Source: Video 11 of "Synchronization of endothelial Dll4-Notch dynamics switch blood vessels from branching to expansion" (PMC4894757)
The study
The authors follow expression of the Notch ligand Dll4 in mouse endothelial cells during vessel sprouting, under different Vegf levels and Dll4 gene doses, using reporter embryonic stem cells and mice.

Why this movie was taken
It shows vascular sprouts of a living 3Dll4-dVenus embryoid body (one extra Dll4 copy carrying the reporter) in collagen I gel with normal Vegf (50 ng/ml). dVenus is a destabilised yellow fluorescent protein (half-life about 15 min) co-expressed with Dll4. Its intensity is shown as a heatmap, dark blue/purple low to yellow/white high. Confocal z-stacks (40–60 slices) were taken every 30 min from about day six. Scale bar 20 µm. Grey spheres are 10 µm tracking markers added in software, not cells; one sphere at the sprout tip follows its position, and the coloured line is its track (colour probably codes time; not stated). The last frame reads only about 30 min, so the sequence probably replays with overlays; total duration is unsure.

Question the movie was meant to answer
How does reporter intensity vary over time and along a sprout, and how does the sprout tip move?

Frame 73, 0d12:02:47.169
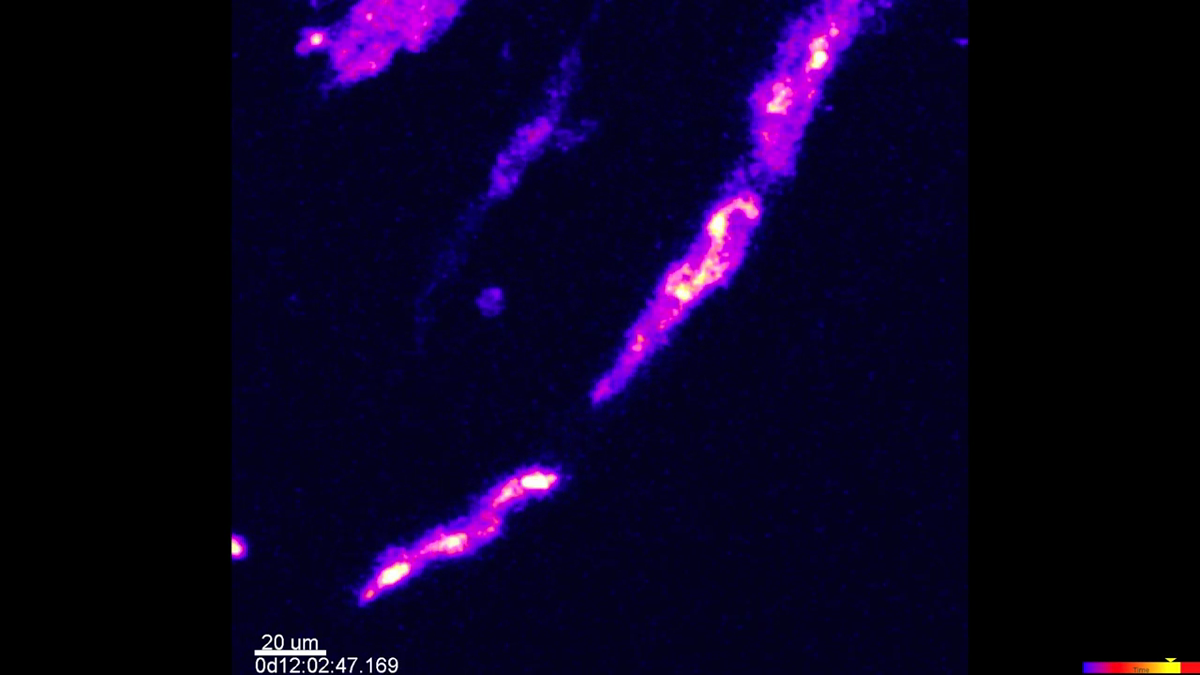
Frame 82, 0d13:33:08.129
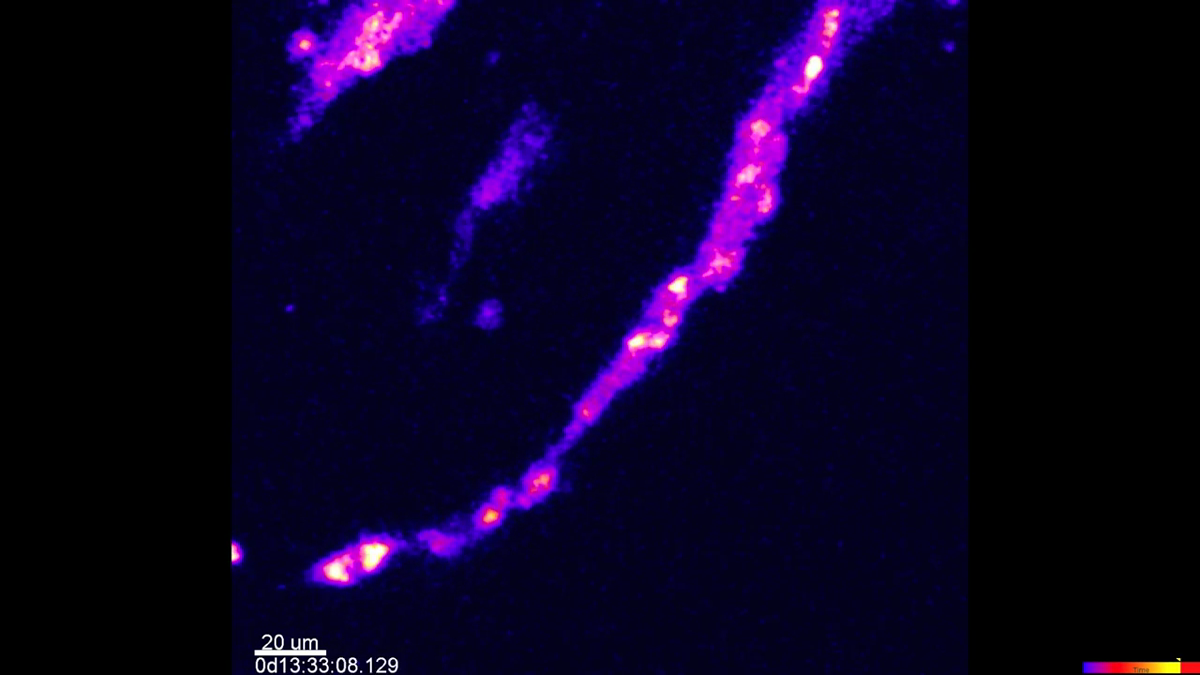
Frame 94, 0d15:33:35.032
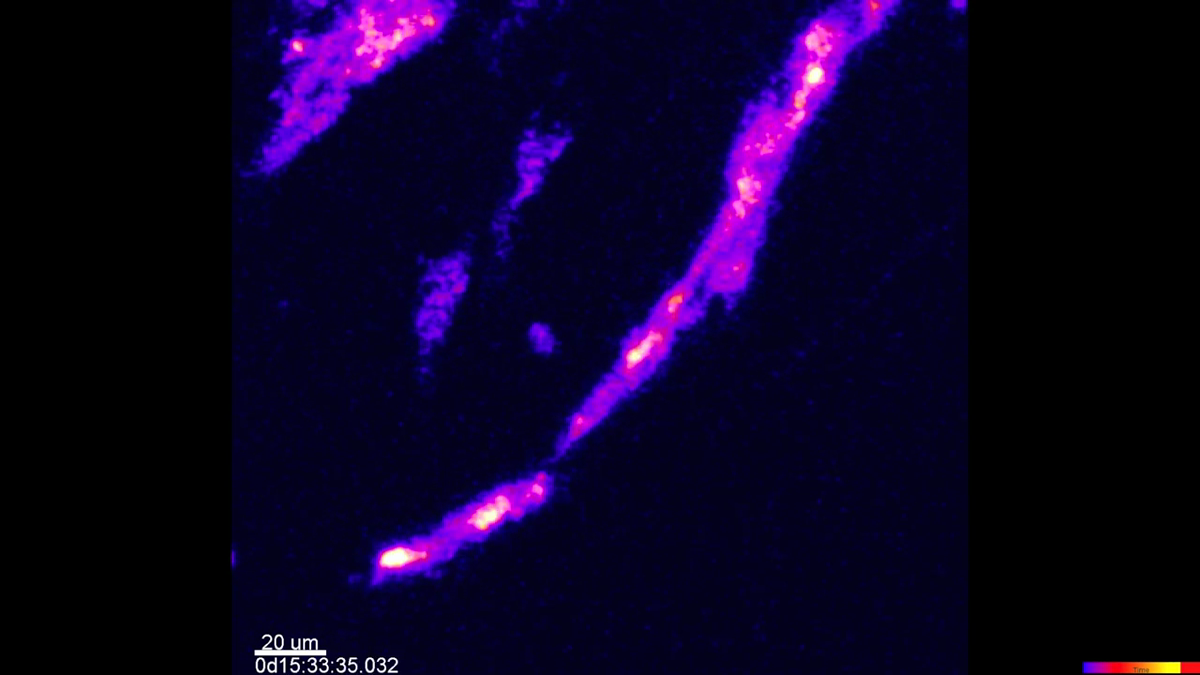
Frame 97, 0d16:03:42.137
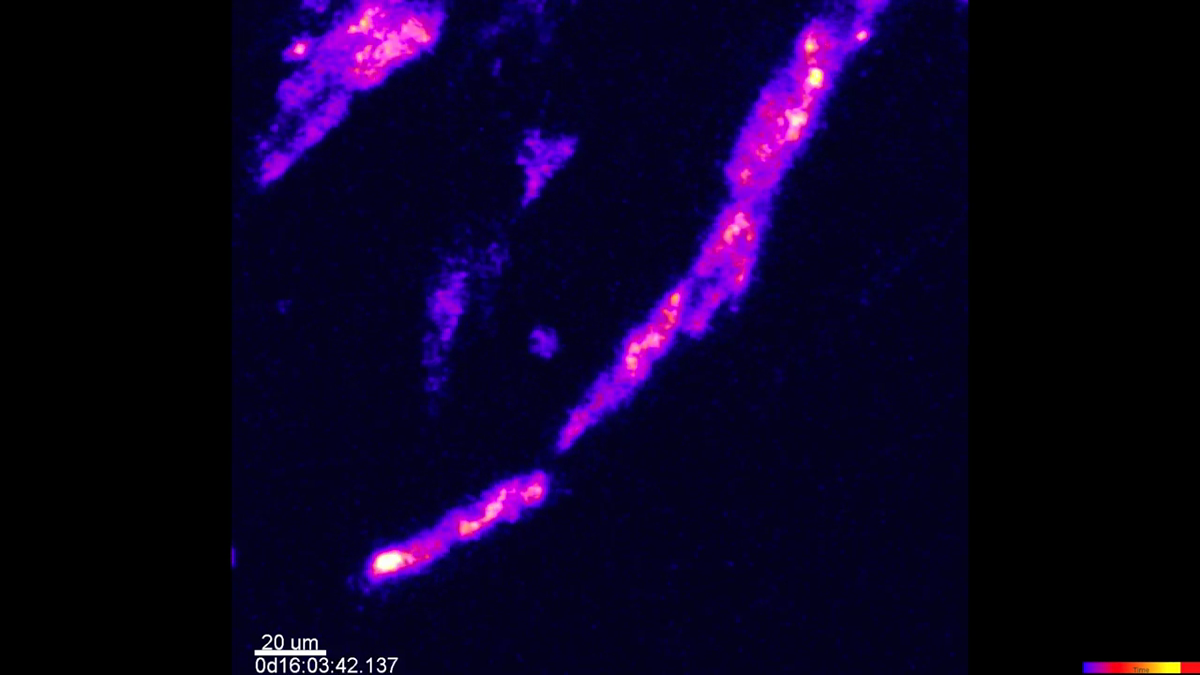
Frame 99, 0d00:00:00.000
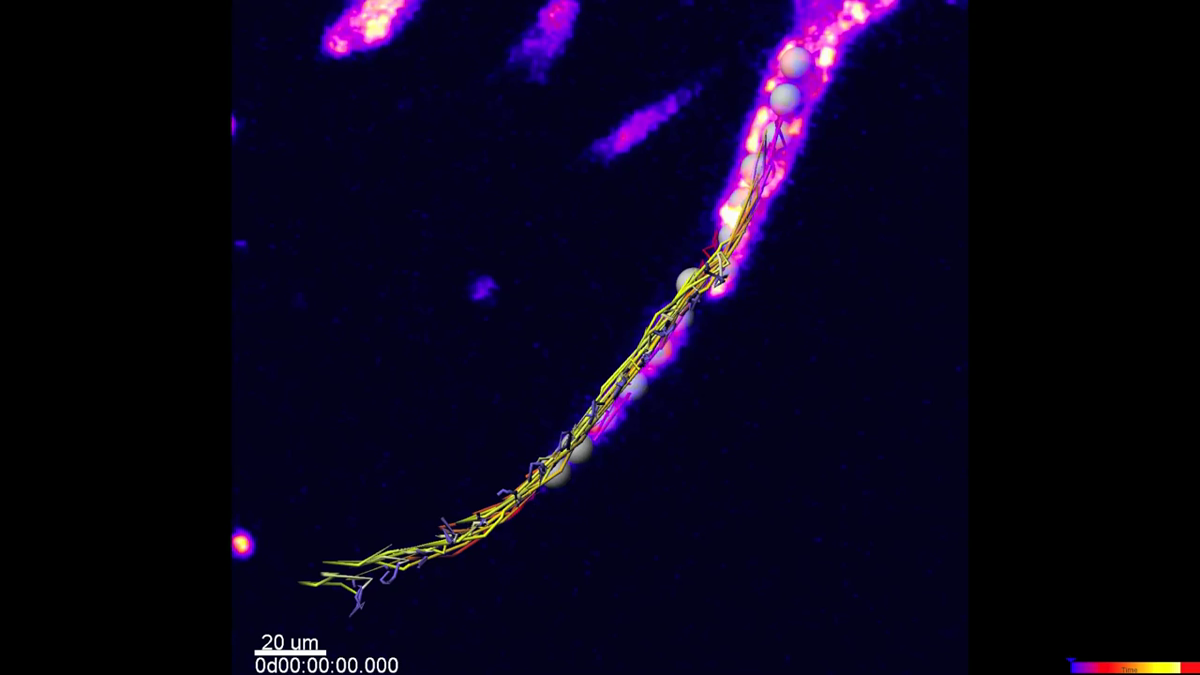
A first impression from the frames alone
A solitary round body, still for 13 h, travels about 15-17 µm toward the main sprout after a neighbour's side branch points at it. Seen: from about 4 to 13.5 h this lobed, sometimes hollow-looking body shows only slow drift shared in part with the bright object at the field edge. Between 13.5 and 16 h it shifts stepwise by about 15-17 µm toward the main sprout. The field-edge object, another tiny speck and the anchored rear of the leading pair do not share this shift. At about 14 h a faint branch of the dim neighbour points toward it, and the branch shortens as the neighbour divides into forward and rear bodies. The notes treated such objects as passive gel markers, so this one is not a valid drift reference late on. Inference: it may be a small living cell starting to migrate, a body pushed or pulled through contact or collagen strain, or debris released when matrix is remodelled. The time order hints at mechanical coupling between endothelial cells through matrix but does not prove it.

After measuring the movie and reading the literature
Quiet round body shifts beside a branching cell
In one movie, a 9 µm round, dimly glowing body that had only drifted with the gel moved about 17 µm toward the main sprout in 2.5 hours, around the time a neighbouring cell's side branch met it and withdrew, but the movie cannot tell a crawling cell from a passive body carried by the gel.

First what is missing: this is one body in one movie, and the tests that would decide the cause (z-position, matrix label, cell marker) cannot be run on it.

What is seen is solid. A compact object about 9 µm wide lies between a dim neighbouring cell and the main sprout at every 30 min time point. From 4.0 to 13.1 h it drifts with the gel: 7.5 µm in y, against 8.5 µm for a speck 55 µm away. Between 13.6 and 16.1 h it moves about 17 µm right and down, toward the sprout, while the speck moves 2 µm the other way. Four successive relative steps of 4-7 µm exceed the maximum of 2.2 µm in the preceding 9 h. Stage drift cannot do this.

The order of events is finer than first described, but limited by sampling. The neighbour's leading process lay 4-6 µm from the body at 12.6-13.6 h with no immediate shift. At 14.1 h a second branch is clear above the body, still 4.5-6 µm short, and the body has already moved about 4 µm; a faint patch at 13.6 h could be an earlier tip. At 14.6 h branch and body touch and the body moves about 2 µm toward the branch. By 15.1 h the branch has drawn back and the body travels on, down and away. Simple push or elastic recoil fits poorly.

Two causes stay open. Local collagen strain may carry a passive body. One speck in Video 7 shifted about 17 µm relative to another with no visible touch, though more slowly and with imperfect tracking, and beads near tip cells are pulled and pushed up to 70 µm away. Against this, neither the distant speck nor the sprout edge follows. Or a small living cell starts to crawl: its speed fits endothelial cells, and lone moving cells occur in Video 6. Against this, there is no protrusion or marker, its elongation is barely beyond earlier values, and its signal stays close to its earlier range. I slightly favour passive carriage; this is inference.

No similar contact event was seen in sampled frames of five other movies. The passages and two figures I opened for this experiment do not mention it; Figure 4 supplement 1, for Video 6, was not opened. The nearest known result is bead displacement around tip cells (PMC4763258). What is left is a single unexplained event, and a caution that a lone body is not a reliable fixed marker. It is not evidence for communication between cells.

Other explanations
1. Small living cell that began to crawl (about 35%). For: mean speed about 7 µm/h and top step near 13 µm/h fit endothelial speeds in aortic explants (PMC6594931); it kept moving after the branch withdrew; Video 6 shows separate reporter-positive cells moving in the gel (by eye, but elongated, not round). Against: no protrusion and no marker; round, dim and little changed for 13 h; signal close to its earlier range. Reporter expression is not shown, since autofluorescence could look the same.
2. Direct mechanical push or pull by the branch (about 12%). For: contact at 14.6 h. Against: about 4 µm of movement before clear contact, most after withdrawal. A process too faint to see could rescue it.
3. Coincidence, z-shift or identity change (about 13%). For: z hidden, one event. Against: continuous track every 30 min, similar area, other objects do not make the same shift.
Stage drift alone is excluded.

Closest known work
Nearest: PMC4763258 (opened by passages). Same: objects in collagen gel are displaced by a nearby endothelial process, up to 70 µm away. Differs: known beads tracked in 3D.
PMC6594931 (opened by passages). Same: endothelial speeds of the same order; a tip cell can turn back when a follower comes close. Differs: labelled nuclei inside branches.
PMC6946139 (opened by passages). Same: protrusion activity linked to matrix motion. Differs: beads, minute time scale.
PMC2528254 (search listing only): a contact-inhibited chemotaxis model, not opened.
Left as new: only one unidentified 9 µm body moving around one branch contact.

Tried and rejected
Later passes are replays with overlays and add no independent data. Drift references: the edge bead is clipped late and the upper-left bead merges with cells, so a single speck is the main reference. Faint background specks could not be linked between time points, so local gel flow at the body was never measured. Automatic tracking of the Video 7 speck failed twice; I use only segmentation positions and images. A round object of roughly similar size stands at the field edge late in Video 15, at (865,33) then (860,32) px two hours later; it is partly cut by the edge, is not touched by a branch, and is a weak control. Whether the neighbour divides or is two overlapping cells cannot be decided.

